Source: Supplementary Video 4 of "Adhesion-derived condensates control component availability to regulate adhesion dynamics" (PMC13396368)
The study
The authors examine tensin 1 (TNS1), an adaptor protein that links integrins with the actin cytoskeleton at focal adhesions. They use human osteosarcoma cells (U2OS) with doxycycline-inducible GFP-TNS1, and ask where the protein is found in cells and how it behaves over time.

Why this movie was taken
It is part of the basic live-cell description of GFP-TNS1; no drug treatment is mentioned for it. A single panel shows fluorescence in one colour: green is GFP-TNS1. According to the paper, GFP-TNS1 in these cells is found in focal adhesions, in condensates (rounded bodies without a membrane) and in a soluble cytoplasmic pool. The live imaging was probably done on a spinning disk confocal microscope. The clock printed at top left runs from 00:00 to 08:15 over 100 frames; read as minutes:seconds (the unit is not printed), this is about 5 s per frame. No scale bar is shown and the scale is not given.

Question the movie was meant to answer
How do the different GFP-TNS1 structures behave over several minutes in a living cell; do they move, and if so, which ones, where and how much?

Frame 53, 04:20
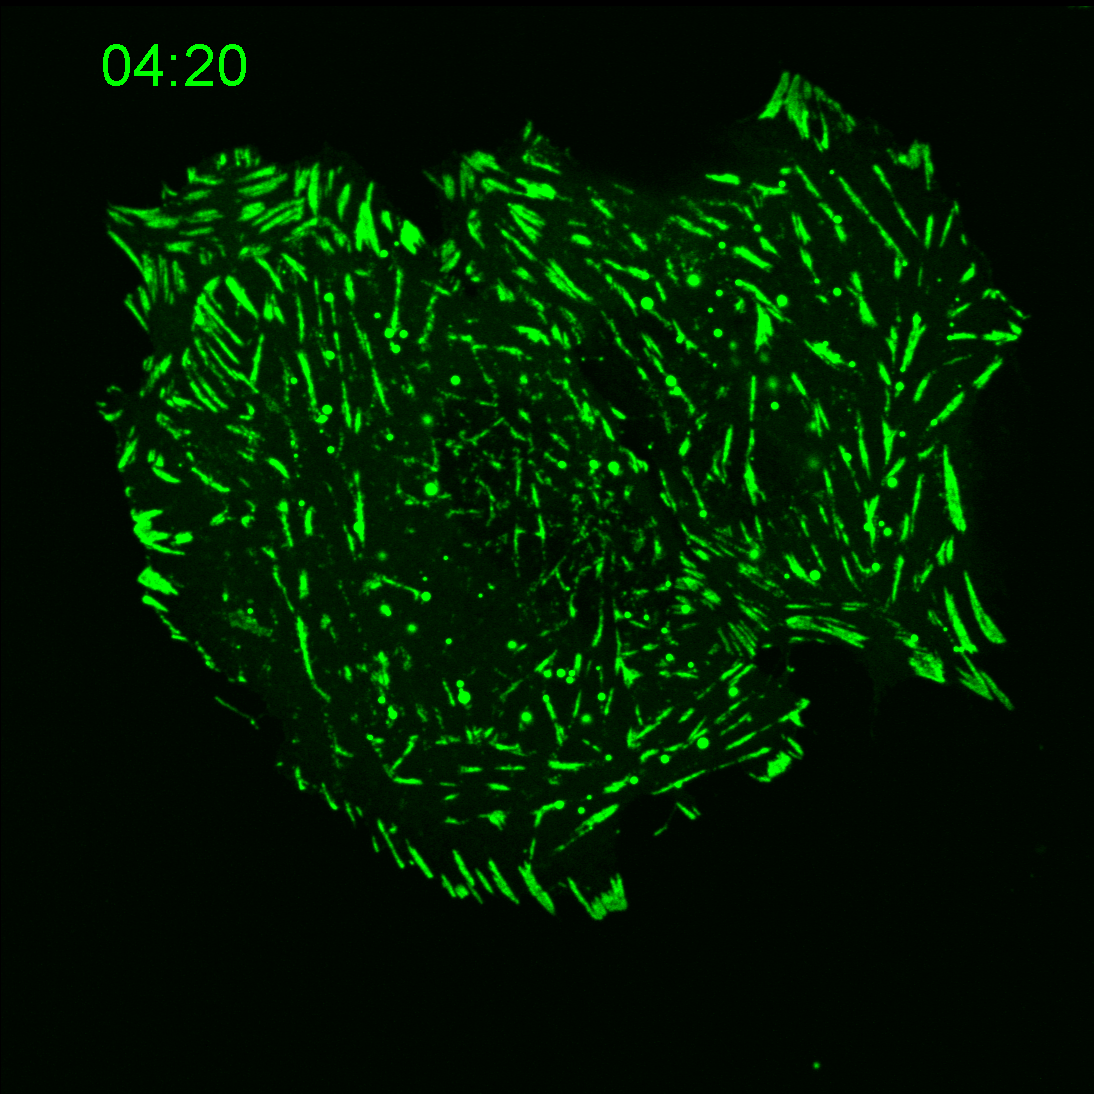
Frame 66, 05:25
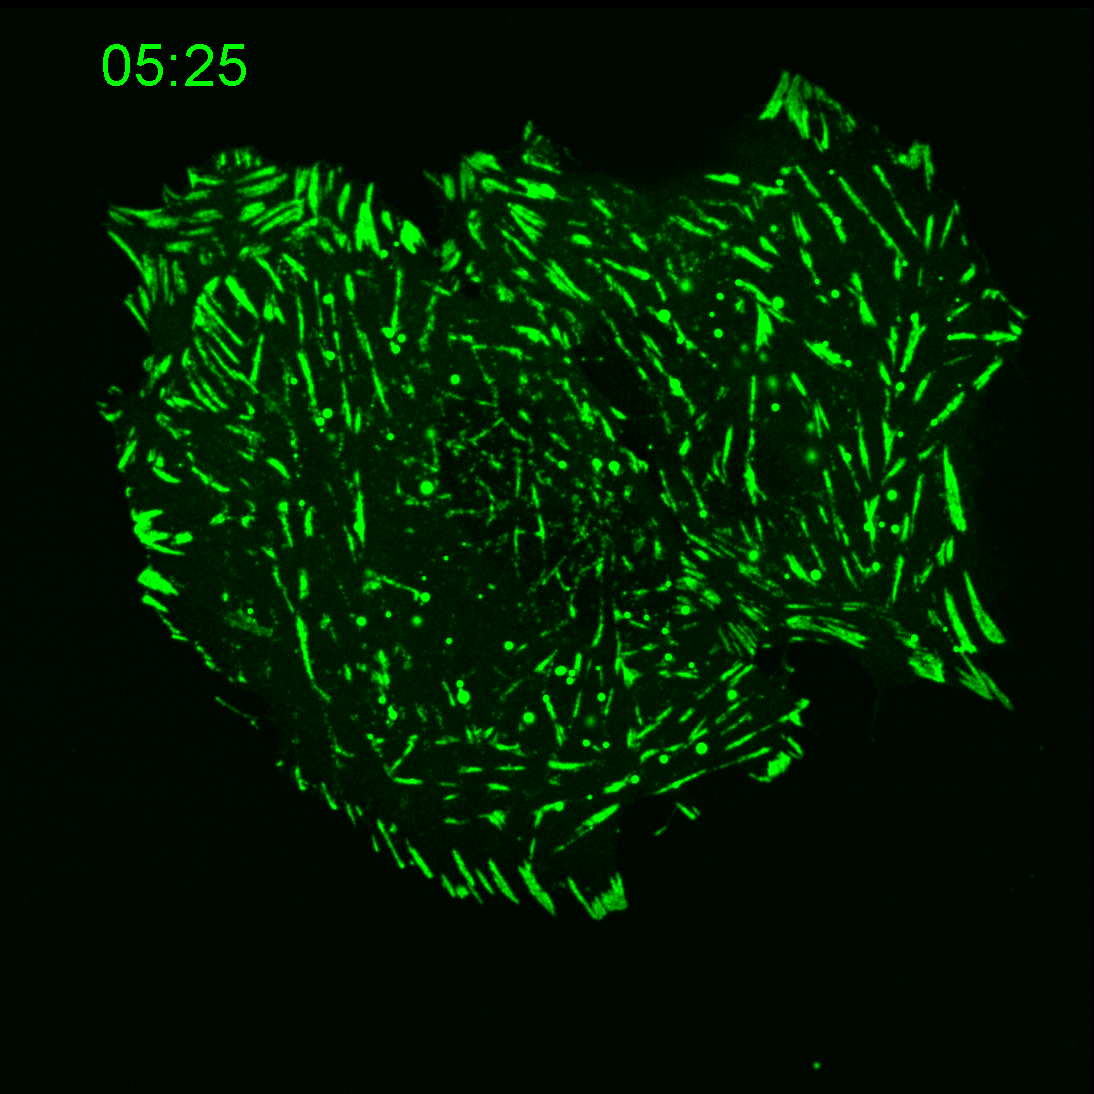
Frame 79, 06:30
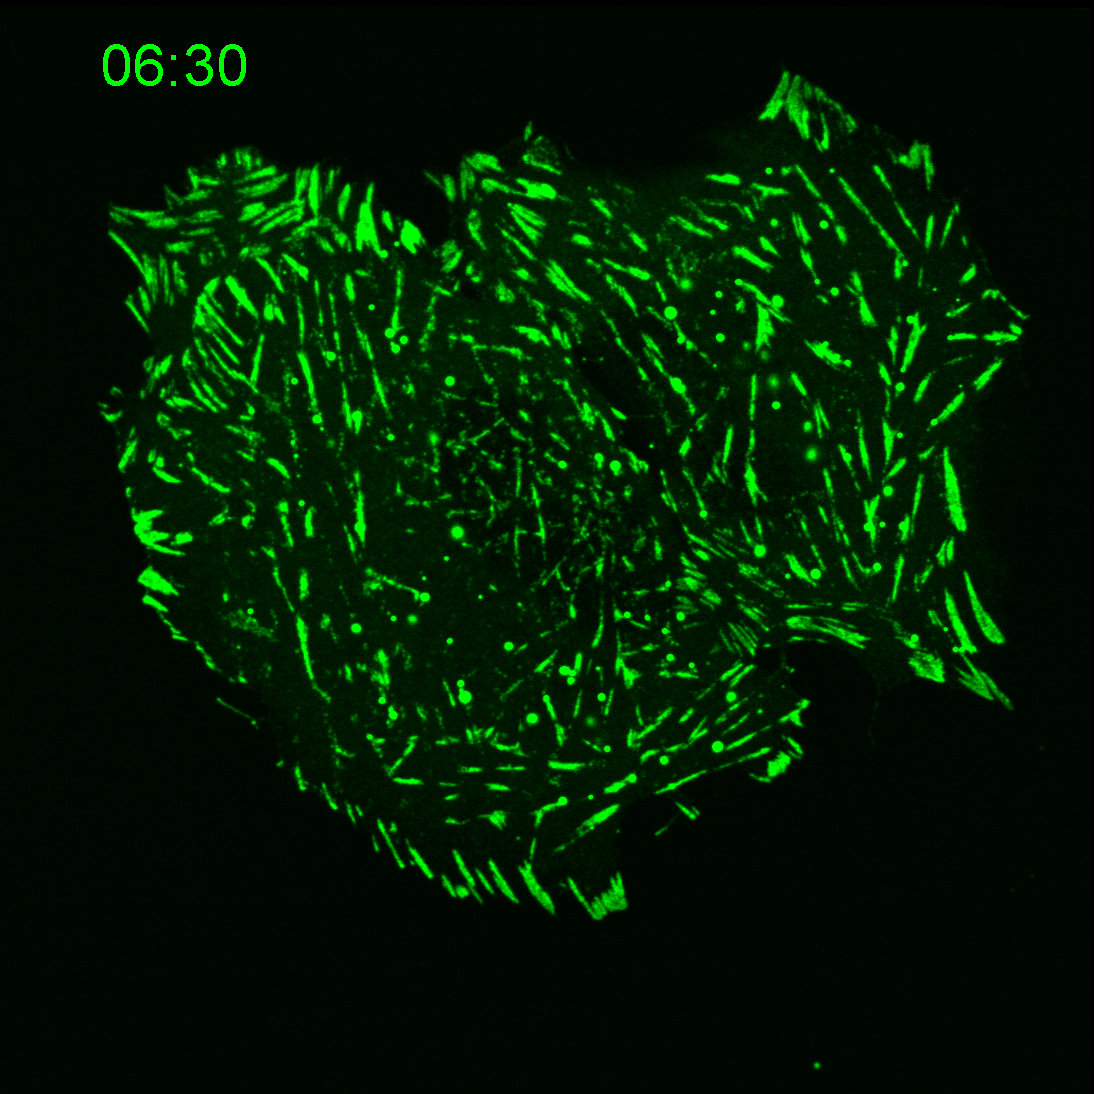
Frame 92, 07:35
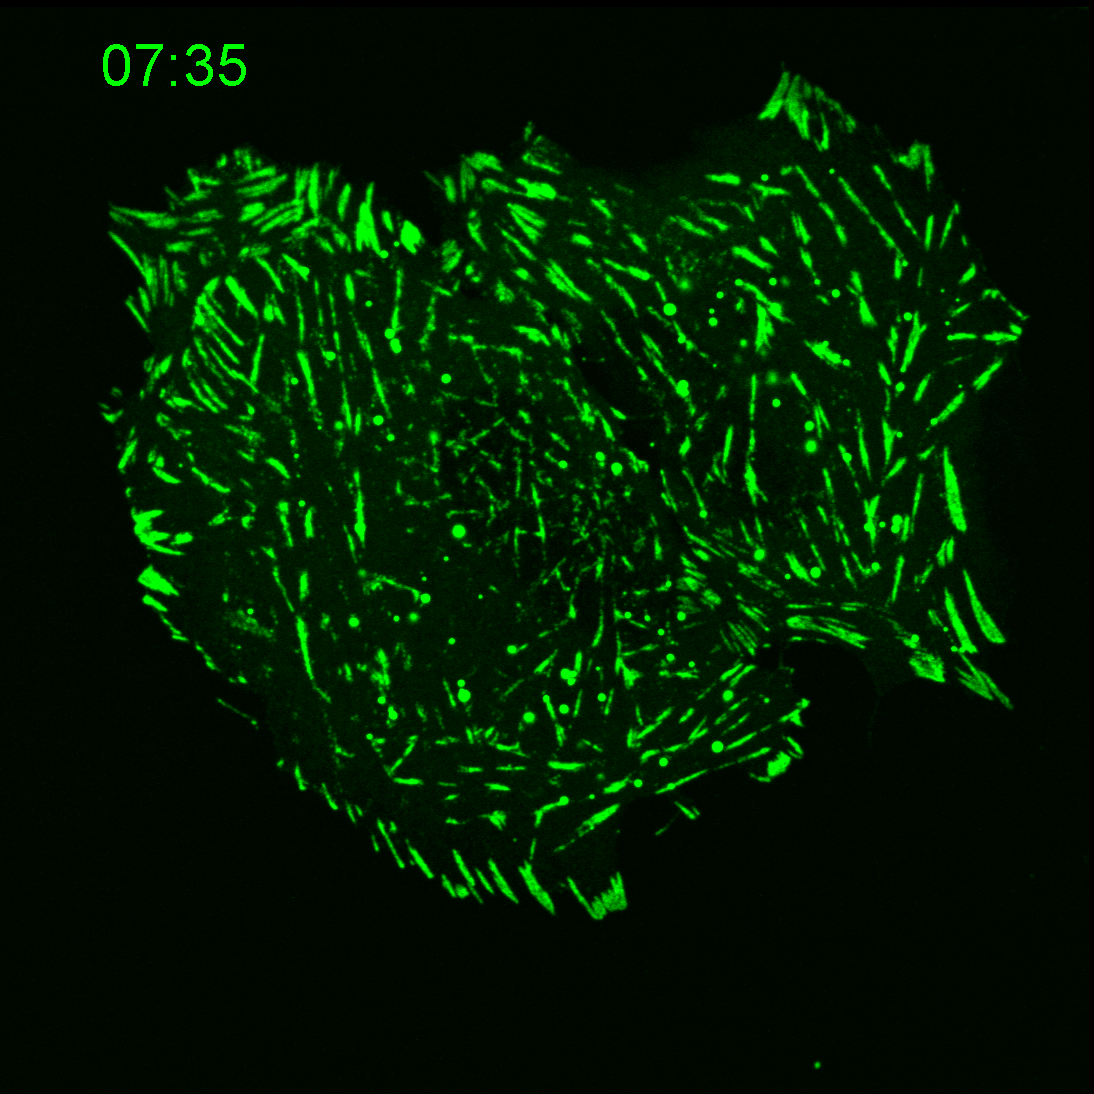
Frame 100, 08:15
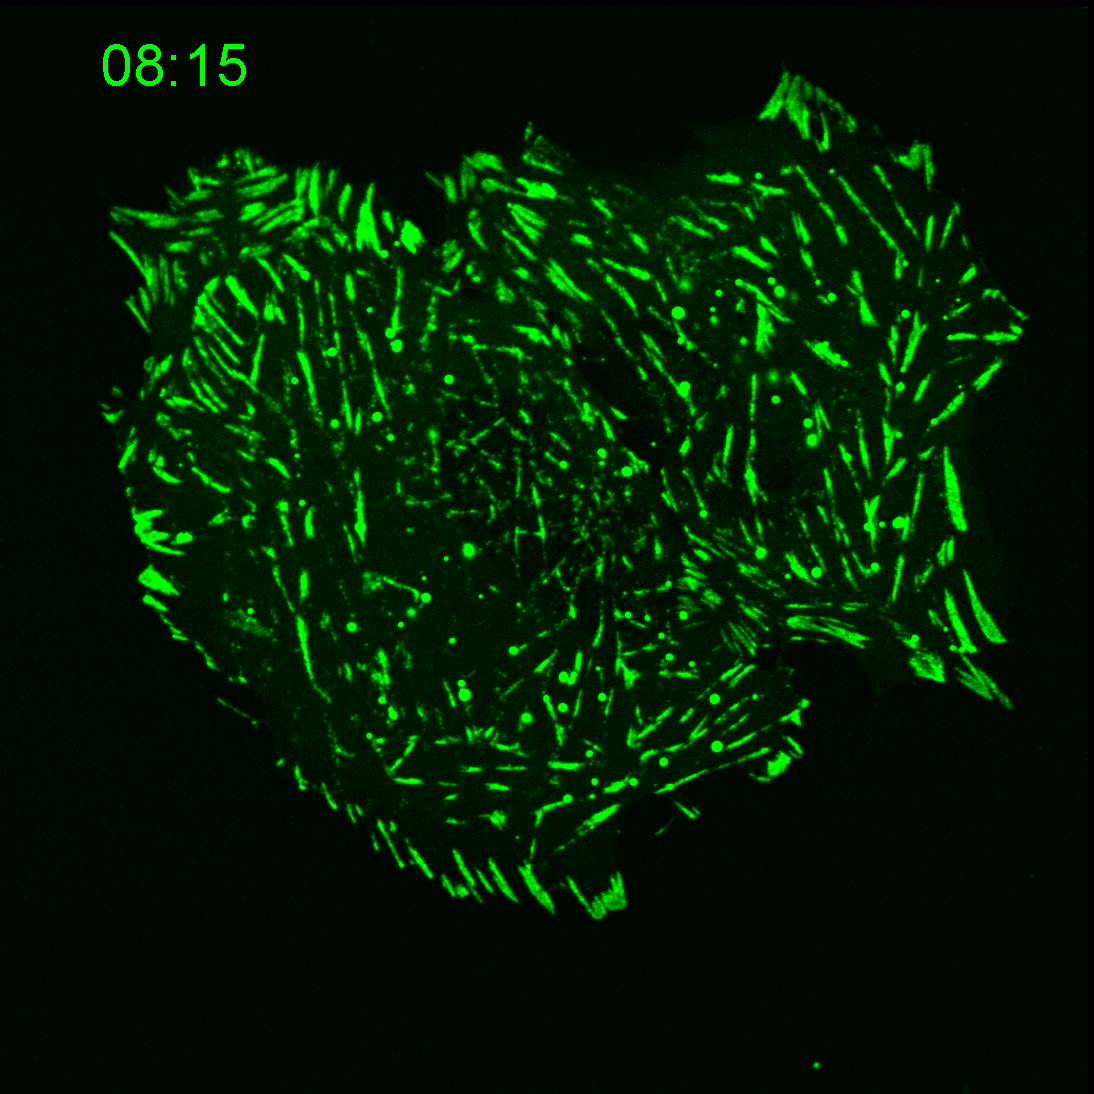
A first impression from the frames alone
A condensate enters between the long left-side adhesions and travels inward across their axis. The notes do not follow this body. A round GFP-TNS1 condensate is first seen at the edge of the close-up at about 05:50. It then moves inward toward the meshwork and is still advancing at 08:15. By eye it covers about five of its own diameters, with a faster stretch between about 06:20 and 06:35 and slower progress afterwards. The nearby adhesions are nearly perpendicular to this path and do not visibly move. Stress fibres ending in those adhesions would therefore be crossed, not used as a simple lane. My inference is that it passes above the basal fibres, rides microtubules or organelle traffic, or is carried by centripetal cortical flow. The path stays inward-biased for more than two minutes, which is longer than the brief runs described so far.

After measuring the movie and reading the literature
A resident tensin droplet makes one fast jump
One tensin-1 droplet that had jittered in place for six minutes slid about four of its own diameters in a straight line within 20 seconds and then nearly stopped, so the movie shows a brief jump, cause untested, rather than a steady journey inward.

The cause of this movement cannot be tested here: only GFP-TNS1 is labelled, in one plane, without drugs. What can be checked is the motion, and the first reader described it only partly correctly.

The droplet did not arrive at 05:50. Followed at every frame, it is present from the start, just left of the central meshwork, and jitters there for six minutes with a net shift of 10.9 px, less than its 14.6 px diameter. It was never between the long left adhesions.

Then comes one jump. Between frames 75 and 79 it slides 60 px in 20 s, almost perfectly straight. This is the largest 20 s displacement among 80 tracks. Shuffling its own steps rarely matches it (p 0.002-0.005), but that does not survive correction for 80 tracks; 4 of 80 tracks reach p below 0.01, where about 0.8 would be expected. After the jump the droplet slips back and dwells, and its progress is no more than random (p 0.29). Sustained inward travel therefore fails.

The path lies about 20 degrees from the long left adhesions, not across them, although it passes a short row of roughly horizontal adhesions that stay in place. Distance to the cell centroid falls only 11 px. Round bodies across the cell show no inward bias (9 of 20 movers inward) and neighbouring adhesions are still, which argues against centripetal flow.

Earlier larger steps seemed to go back and forth along the same line. With linked steps removed this is weaker: p 0.008 for three steps and 0.05 for moves between dwells, one of them 60 degrees off.

I favour brief carriage along a microtubule or attached organelle (about 50%), by analogy with DCP1A condensates in U2OS cells, which are mostly confined and make rare nocodazole-sensitive jumps at about 0.2 um/s. If the scale matches Videos 1 and 2, this droplet ran at about 0.3 um/s. Active diffusion through a corridor is the main rival (about 33%); membraneless viral bodies move that way.

The source paper says, citing this movie, that distal condensates move dynamically. Its panels for it, Supplementary Fig. 1D-F, could not be opened. Videos 1, 2 and 7 show no such run (0 of 3), but cropping and slow sampling make that a weak negative. What is left as new is one possible example in one cell.

Deciding test: 1 s z-stacks with labelled microtubules and ER, with nocodazole or latrunculin.

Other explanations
1. Active diffusion or caging with release along a corridor between fibres, pushed by actomyosin or a passing organelle: about 33%. For: confinement, reversals, random-like late motion, the same axis could be a corridor. Against: a near-perfectly straight 20 s run.
2. Local cytoplasmic flow: about 8%. Against: two small dots near the run do not move, though they may be anchored.
3. Centripetal cortical flow: about 4%. Against: nearby structures do not move, and 80 tracks show no inward bias (mean 0.06 +/- 1.28 px; 9 of 20 movers inward).
4. Chance extreme of unbiased motion with variable step size: about 3%. For: uncorrected p 0.002-0.005 becomes about 0.16-0.4 over 80 tracks, and frames 80-100 are random-like. Against: four long steps in a row within 6 degrees of one line.
5. Focus change or different bodies: about 2%. Against: continuous track, apparent radius 6.2-7.0 px in 5-frame means, drift 0.25 px or less.

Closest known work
Nearest: PMC12262303 (opened by keyword). DCP1A hyperosmotic condensates in U2OS cells. Same: mostly confined, rare straight jumps. Differs: stress-induced RNA-decay condensates; jumps shown to need microtubules not actin, and ER tethering shown. Left as new here: only a single possible example for an adhesion-derived condensate without imposed stress.
PMC10939199 (opened by keyword): VSV inclusion bodies, membraneless, confined with occasional moves in random directions. Supports the corridor or active-diffusion rival.
PMC12201949 (opened by keyword): p130Cas droplets leave focal adhesions, move into cytoplasm and sometimes back; no dwell-and-jump analysis in the passages seen.
PMC12637021 (opened by keyword): tensin3 condensates contain tensin1 and microtubule-targeting KANK1/2; no transport reported in the passages seen.
PMC13396368 (source, opened): states dynamic movement of distal TNS1 condensates.

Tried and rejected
First local-peak tracker slipped onto edges at frames 68-75 and 29; a second failed before frame 76; replaced by grey opening plus nearest body, checked by eye. A focus-halo test for height gave no relation with step size (r 0.05), so passing above the fibres is untested. One script crashed. Cell-wide inward flow was tested and not found. The claim of a pre-run shuttle on a fixed line was weakened after removing linked steps. Other automatic fast movers include linking errors, so no rate of jumping is claimed.

